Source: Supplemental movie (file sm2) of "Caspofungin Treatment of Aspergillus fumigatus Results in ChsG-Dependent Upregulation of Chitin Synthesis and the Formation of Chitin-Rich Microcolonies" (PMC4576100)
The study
The authors expose the mould A. fumigatus to caspofungin, an echinocandin that inhibits synthesis of the cell wall polymer β-1,3-glucan, and test how cell wall chitin and individual chitin synthases relate to the fungus's response to the drug.

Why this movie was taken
It most likely belongs to the microfluidics time-lapse of single wild-type germlings. Spores were trapped in a perfusion chamber and grown in Sabouraud dextrose broth for 6 h with or without CaCl2 and calcofluor white (agents used to stimulate chitin synthesis), then given 32 µg/ml caspofungin for 6 h, then drug-free medium for 8 h. The file does not say whether this is the pretreated or the untreated arm, or which part of the schedule is covered. Single panel, transmitted light (DIC), greyscale; no fluorescent marker is shown. 29 frames; no clock is printed and the frame interval is not stated. Scale bar 20 µm.

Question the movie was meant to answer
How do the form, integrity and growth of individual germlings change over the course of the perfusion, if at all?

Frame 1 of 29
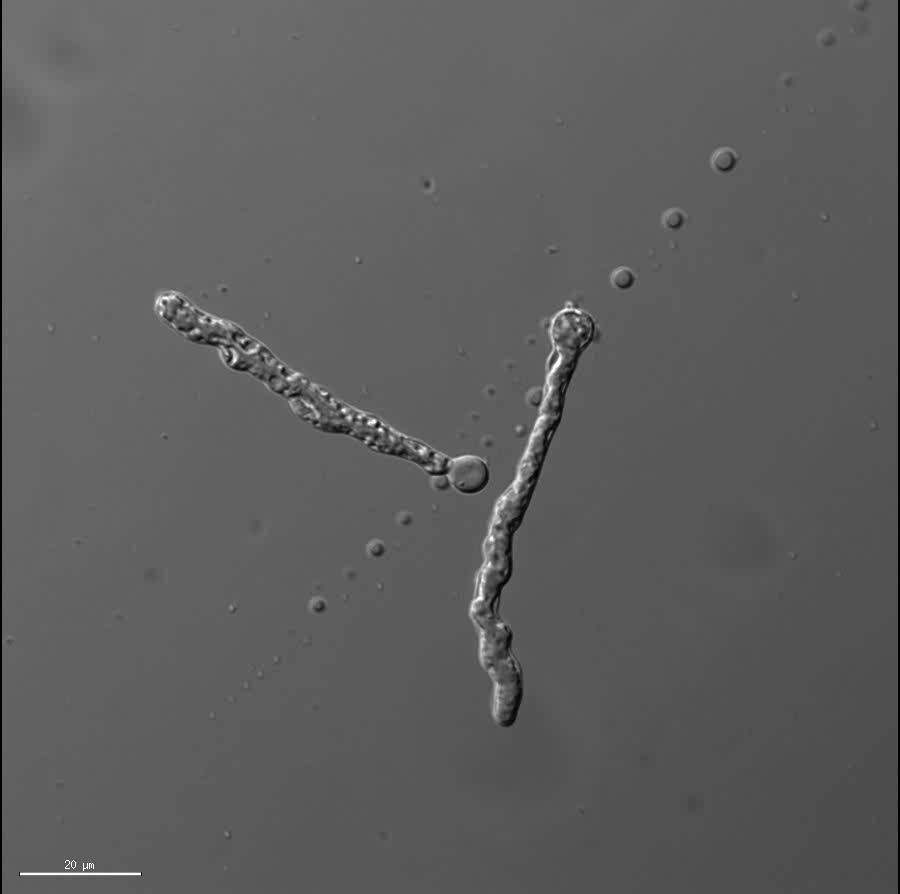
Two *A. fumigatus* germlings are being filmed, each a swollen conidium that has sent out one main germ tube, about 55 to 65 µm long and roughly 5 µm wide. A hypha normally grows at its tip: vesicles deliver membrane and wall-making enzymes there, β-1,3-glucan and chitin are laid down and cross-linked, and the stiffening wall behind the tip holds turgor and keeps the tube cylindrical. Caspofungin blocks glucan synthase, so the weakest place should be the growing apex, where wall is newest. The experiment asks whether chitin, made by separate synthases, can compensate, and whether growth resumes.

Neither germling is a smooth, straight tube. Both have wavy, bulging outlines with small lateral swellings. This alone does not point to drug or wall stress: in a companion movie labelled as drug-free medium, a germling and its branches are also kinked, wavy and bulging. One germling here has coarse, pitted cytoplasm along its tube, while its conidium is almost featureless, probably filled by a vacuole or emptied of cytoplasm. The other has finer contents in its tube and a granular conidium. Both tips remain rounded and closed, with no obvious spilled cytoplasm, so gross integrity seems preserved. One still image cannot show whether either cell is growing or alive.

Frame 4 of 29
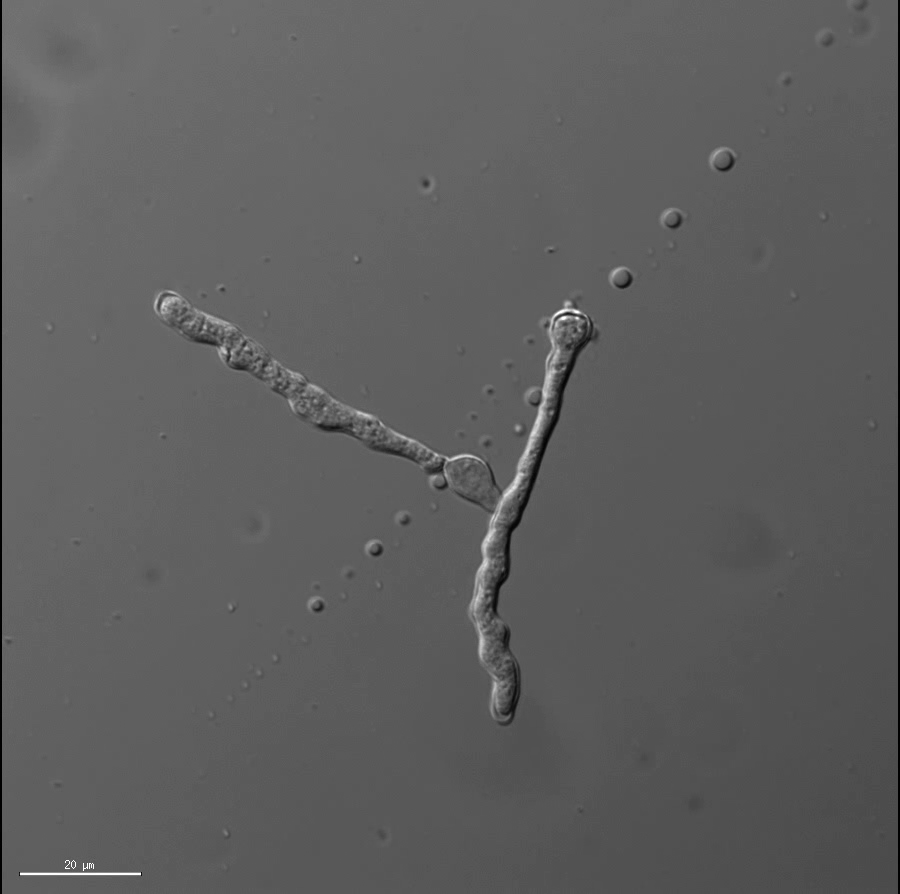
The coarse-textured germling is starting to grow again, but from its conidium rather than its old tip. The conidium first swells evenly over two intervals, from about 6 to nearly 8 µm across, which roughly doubles its volume; then, within one interval, it pushes out a tapered outgrowth about 5 µm long that reaches the neighbouring hypha. Even swelling followed by a single outgrowth resembles a spore germinating afresh, with vesicle delivery redirected to one site. A herniation through weak wall is still possible until the outgrowth elongates as a tube. My earlier suggestion that this conidium might be emptied of cytoplasm now looks wrong.

Within the first interval, both germlings lose their coarse, pitted interior and become finely granular, and the cytoplasm refills the side bulges, perhaps through vacuole remodelling or an osmotic shift as the medium changed. Neither original apex advances. Instead, the protoplast draws back from the wall at both tips, and also at the second germling's conidium, leaving clear caps. The old apices may be damaged or being sealed off. The new growth cannot date the drug: in a companion movie, surviving compartments also send out new growth while the medium is still labelled 32 µg/ml caspofungin.

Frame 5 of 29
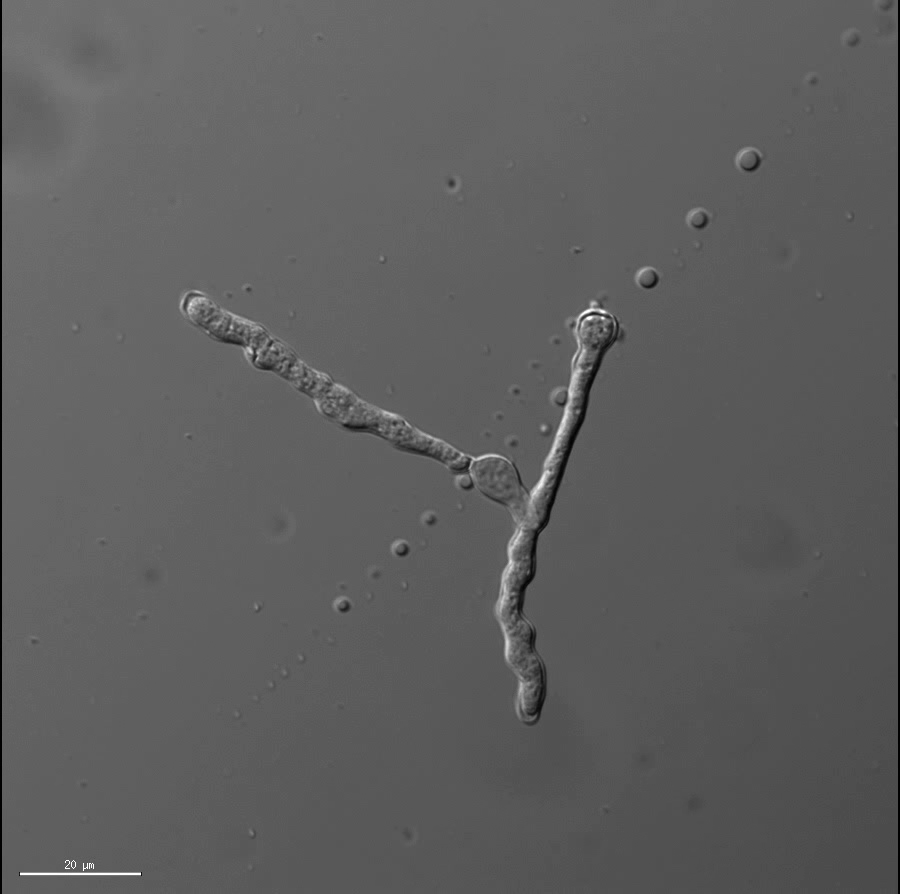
The conidium's outgrowth keeps extending, by roughly 3 µm, and its tip now lies across the neighbouring hypha instead of stopping at its side. Its far portion stays narrow and smooth-walled while the conidium behind it shows no obvious further swelling, which supports a new germ tube over a bulging herniation. The tip probably slid over or under the hypha; overlapping outlines alone do not show fusion. The conidium's contents turn more mottled, perhaps as vacuoles form and cytoplasm moves into the tube.

Elsewhere, neither old apex advances, the clear caps remain, and the granules in the old tubes keep almost the same pattern. Such stillness weakens my vacuole-remodelling idea: the abrupt granularity and retraction may mark injury or death. The sharp boundary between smooth conidium and granular tube suggests a septum, possibly plugged by a Woronin body as in other injured hyphae, leaving the conidium as the surviving compartment.

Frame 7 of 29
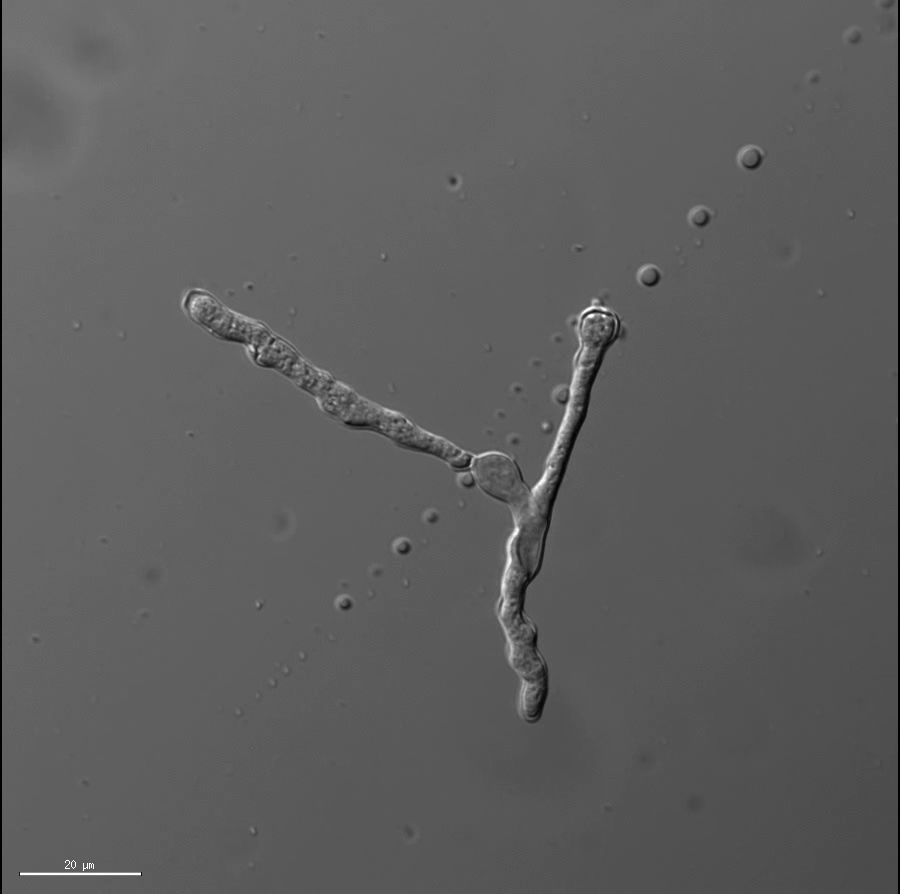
The conidium's new germ tube is now growing steadily at its tip, adding about 7 to 9 µm over two frame intervals, slightly faster than the 3 µm I estimated before. It keeps a smooth outline and a fairly even width of about 4 µm, and its end stays closed, so a herniation now looks unlikely: the apex is adding wall fast enough to contain turgor and shape a tube. That fits restored glucan synthesis after drug washout, or chitin compensating while drug is still present; this movie cannot separate them.

The tube has turned to run along the neighbouring hypha, probably by contact guidance or confinement. The neighbour's contour still shows through, with no sign of fusion. The conidium holds its size, and its mottled interior becomes smoother with faint rounded outlines, probably vacuoles filling behind the advancing cytoplasm.

Both old tubes keep their granules, clear caps and halted tips, strengthening the case that those compartments are dead or badly injured, while the conidium alone survives.

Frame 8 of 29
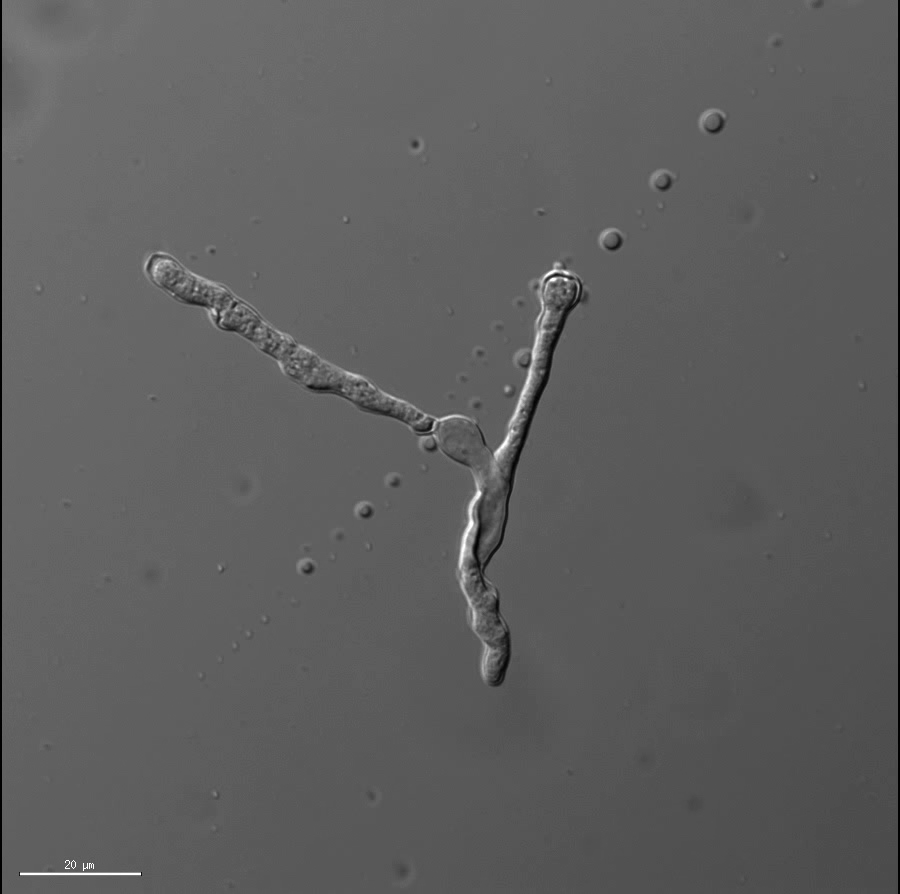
The conidium's new germ tube is still growing by tip extension, adding about 5 to 6 µm in this one interval, slightly faster than its previous pace of about 4 µm. Such steady advance suggests that vesicle delivery and wall assembly at the new apex are keeping up with turgor. The tube keeps a closed, smooth outline without ballooning or bursting. Its end looks narrow, but it lies against or partly under the neighbouring hypha, so its true shape may be hidden.

The tube follows the neighbour into the concave side of a bend, and a sharp crease now separates the two along much of their contact. This favours two separate walls over fusion. The neighbour keeps its curvature, so the tube is not visibly bending it aside. The conidium holds its size, about 7 µm across, and remains smooth, probably because vacuoles fill it while cytoplasm follows the tip.

Neither old apex advances; their clear caps and the granular contents of the old tubes persist, still consistent with dead or badly injured compartments.

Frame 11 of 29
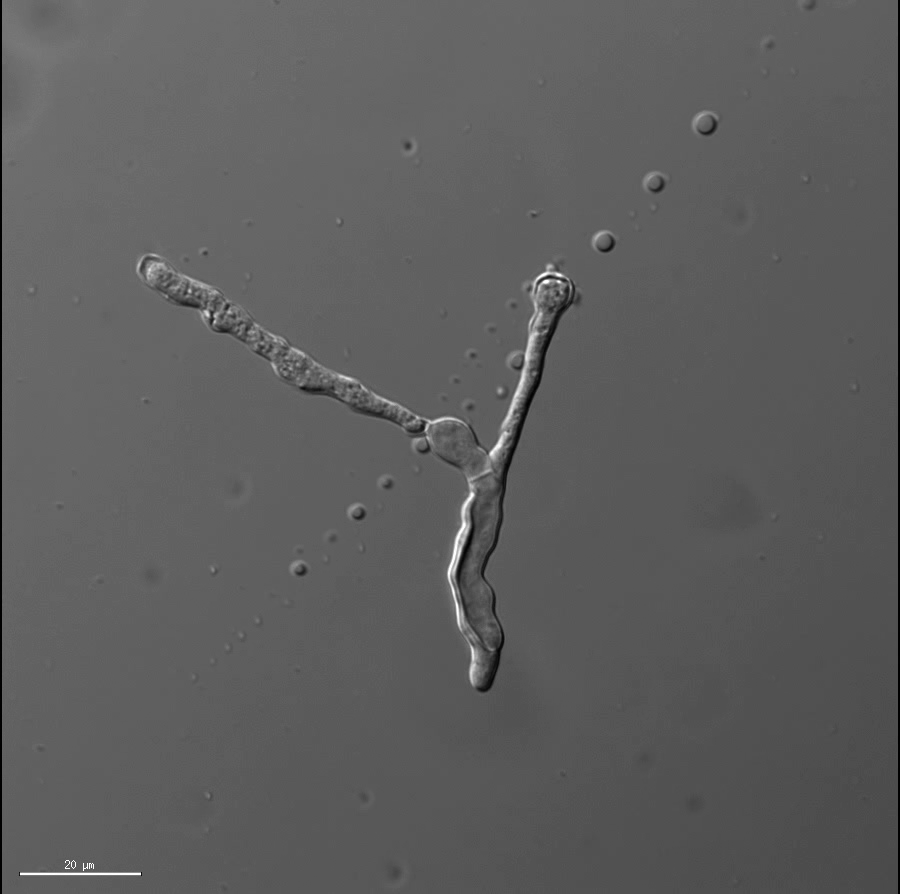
The new germ tube keeps extending from its tip, about 13 µm over three intervals or roughly 4 to 5 µm each, close to its earlier pace, and is now either growing inside the neighbouring hypha (intrahyphal growth) or pressed hard along it. Its rounded, closed tip follows the neighbour's bends and bulges. Smooth cytoplasm takes the place of the neighbour's granular contents, which remain as a narrow strip along one side, and by the current frame the clear cap at the neighbour's apex has filled, as if dead cytoplasm had been pushed ahead. The shared outline widens on both sides as the tip passes, by about 1.5 to 2.5 µm, and at the narrowest waist it nearly doubles.

The displaced contents slightly favour growth inside, which puts my reading of simple contact guidance in doubt. The stretching counts against it, since an old wall would have to give way a lot, so growth tight over or under a flattened neighbour is not excluded. The crease still argues against fusion. In caspofungin-treated *A. fumigatus*, intrahyphal growth is known within a hypha's own lysed compartments (PMC12884456); entry into another germling would need a neighbour too injured to resist with turgor.

A cross-wall also appears at the tube's base near the conidium, faint at first, then sharp. It is probably a septum, normally a chitin-rich structure, so septation and tip growth are both working. Neither old apex advances.

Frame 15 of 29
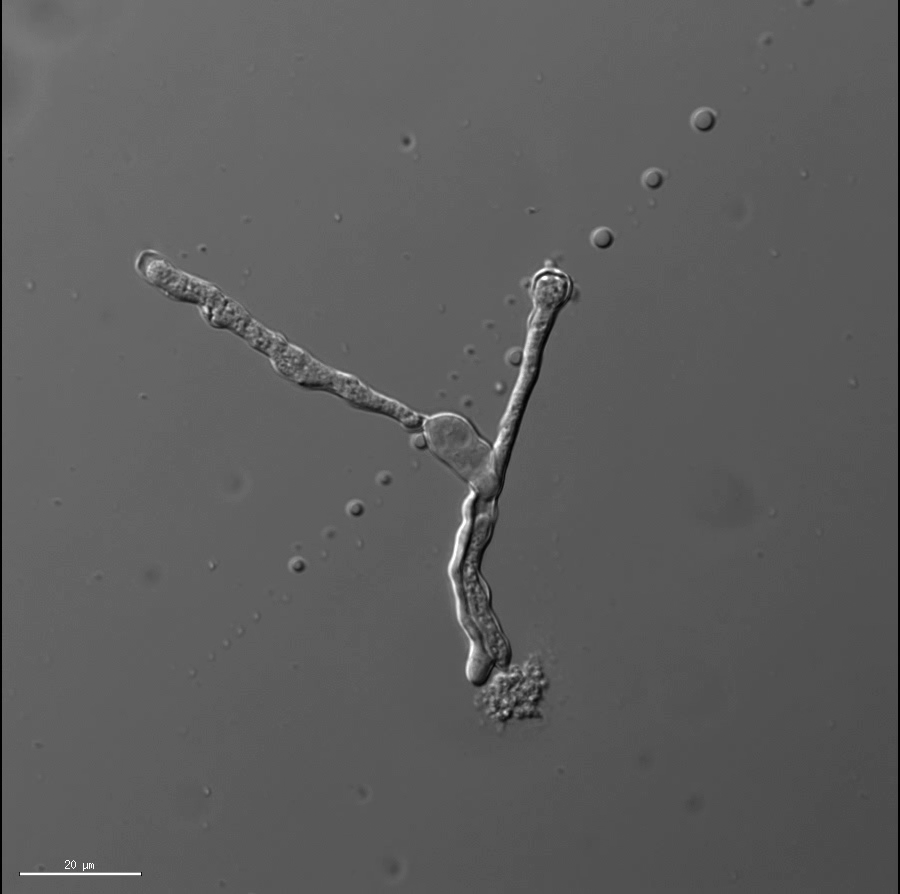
The new germ tube has lysed at its apex, while its conidium survives behind the septum. Its tip first emerges as a smooth, rounded lobe beside the neighbour's old apex, then bursts within one interval, throwing out a clump of granular cytoplasm about 10 µm across. The contents left behind turn coarse and draw back from the base. Turgor probably exceeded the strength of the new apical wall, as expected when β-1,3-glucan synthesis is blocked, perhaps helped by losing the neighbour's support. My earlier inference of adequate wall assembly was too optimistic, and drug may still be present.

The septum holds: the conidium stays full and smooth, and the cross-wall bows toward the emptied tube, fitting turgor now on one side only. By the current frame, a small rounded bulge pushes into the tube's base, probably the start of another outgrowth.

The neighbour's tip stays closed throughout, so growth tight against it is again as plausible as growth inside it.

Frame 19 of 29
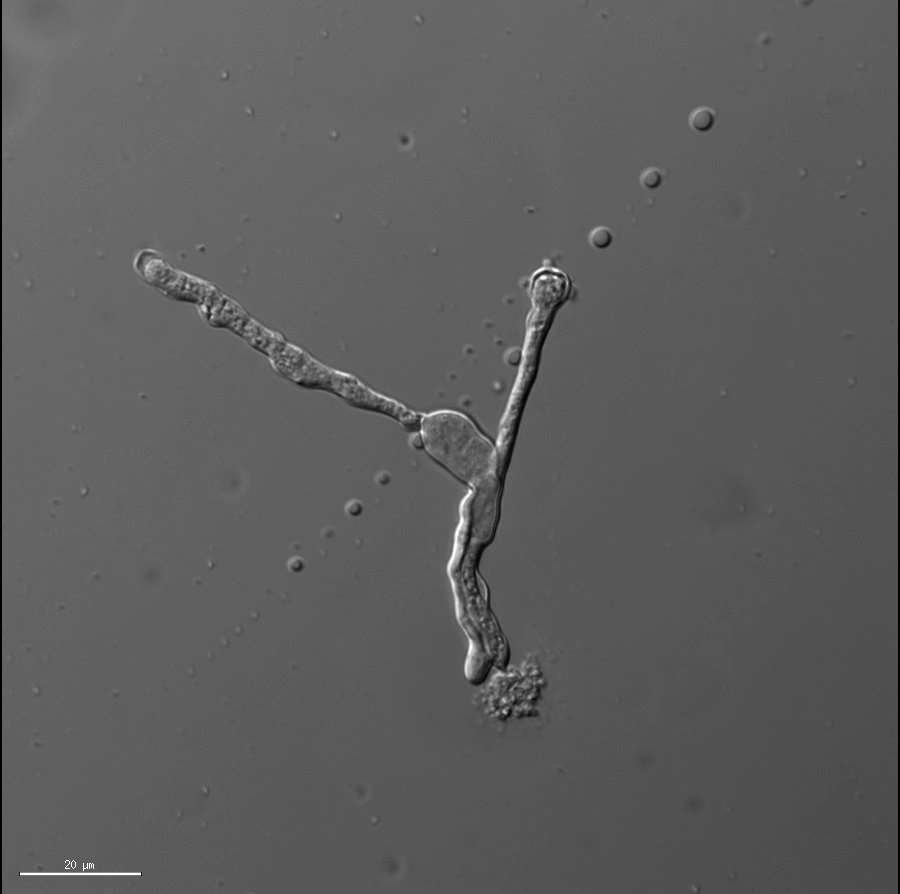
The surviving conidium is regenerating by growing a replacement tube inside the wall of the one that lysed. The small bulge at the septum becomes a smooth, rounded tip that advances about 7 µm over four intervals. At just under 2 µm each, this is less than half the pace of the first tube. It fills the space left by the withdrawn cytoplasm, then reaches the granular remains, which give way or thin out ahead of it.

Directional elongation means this is more than a septum passively bowing under one-sided turgor: new wall and membrane are probably being added at the septal face. Growth from a septum back into a lysed compartment is known in caspofungin-treated *A. fumigatus* (PMC12884456). The old wall may act as a supporting sleeve, although this tip has yet to grow beyond it.

The conidium, which had kept its width while the first tube grew, now widens from about 7.3 to 8.6 µm. It therefore still holds turgor, and some of its expansion is now spread over the whole cell instead of focused at the tip. The expelled cytoplasm and both original germ tubes do not recover, consistent with death. Continued growth alone does not show whether drug has been removed.

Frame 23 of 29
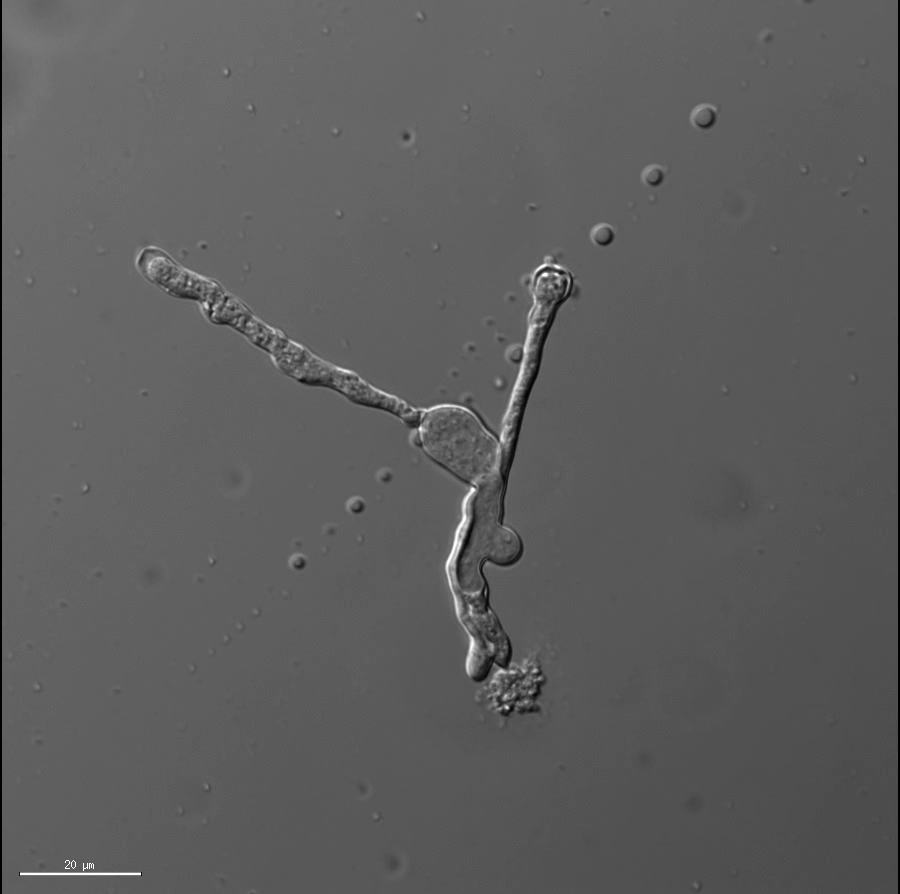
The replacement tube now expands at two places: its tip keeps moving through the dead tube, and a new side bulge has pushed out of its flank. The enclosed tip advances about 8 to 9 µm over four intervals, near its earlier 2 µm pace, and the granular remains ahead of it are compacted or displaced. The bulge appears suddenly in the third interval at the bend, then roughly doubles its projection to about 4 µm in the fourth, leaving a smooth dome about 6 µm across.

This partly supports the sleeve idea: the tube stays narrow where old wall surrounds it, but rounds up where it pushes outside. The bulge could be a new branch, with vesicles delivered to a second site, or turgor herniating through weak wall. Its round, non-tapered shape favours weak wall, much like the lobe that preceded the earlier burst, but it remains closed.

The conidium goes on enlarging, from about 8.6 to nearly 10 µm wide. Turgor is therefore holding, and wall is probably still being added or loosened over the whole cell as well as at the tip. Neither original germ tube recovers.

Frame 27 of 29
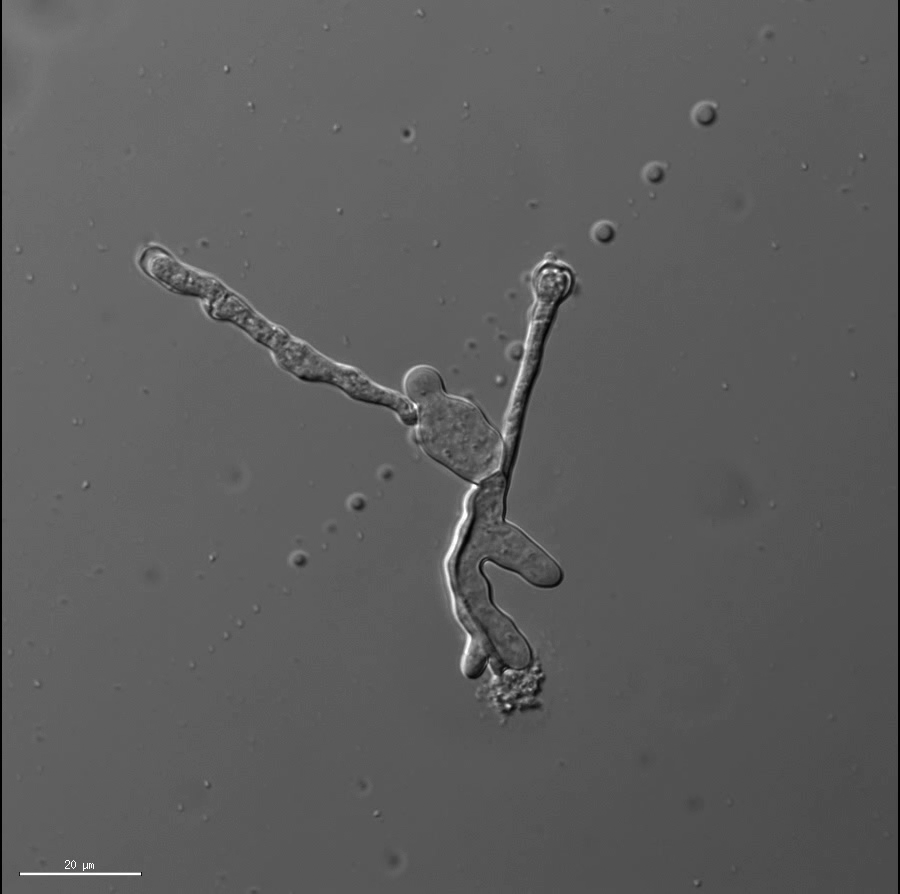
The surviving cell is now growing at three sites. The side bulge has become a branch, adding about 8 µm over four intervals while its width stays near 6 µm and its end rounded and closed. This corrects my preference for herniation through weak wall: wall is evidently being added and stiffened fast enough to shape a tube.

The main replacement tip also speeds up, from about 2 to nearly 4 µm per interval. It clears the remaining dead cytoplasm and reaches the burst end of the old tube, probably emerging there without lysing, so the sleeve now seems less essential. A sharp cross-wall reappears at the tube's base in the first interval and persists, probably a renewed septum.

In the last two intervals the conidium, now 10 to 11 µm wide, also bulges beside its dead original germ tube, first as a small knob, then as a smooth dome about 6 µm across. It may be a new germ tube or a weak-wall herniation. Sturdier growth does not prove that drug has gone: in a companion movie, wide, branching, septate outgrowths form while the medium is still labelled 32 µg/ml caspofungin. Drug removal and chitin compensation both remain possible. Both original tubes stay inactive.

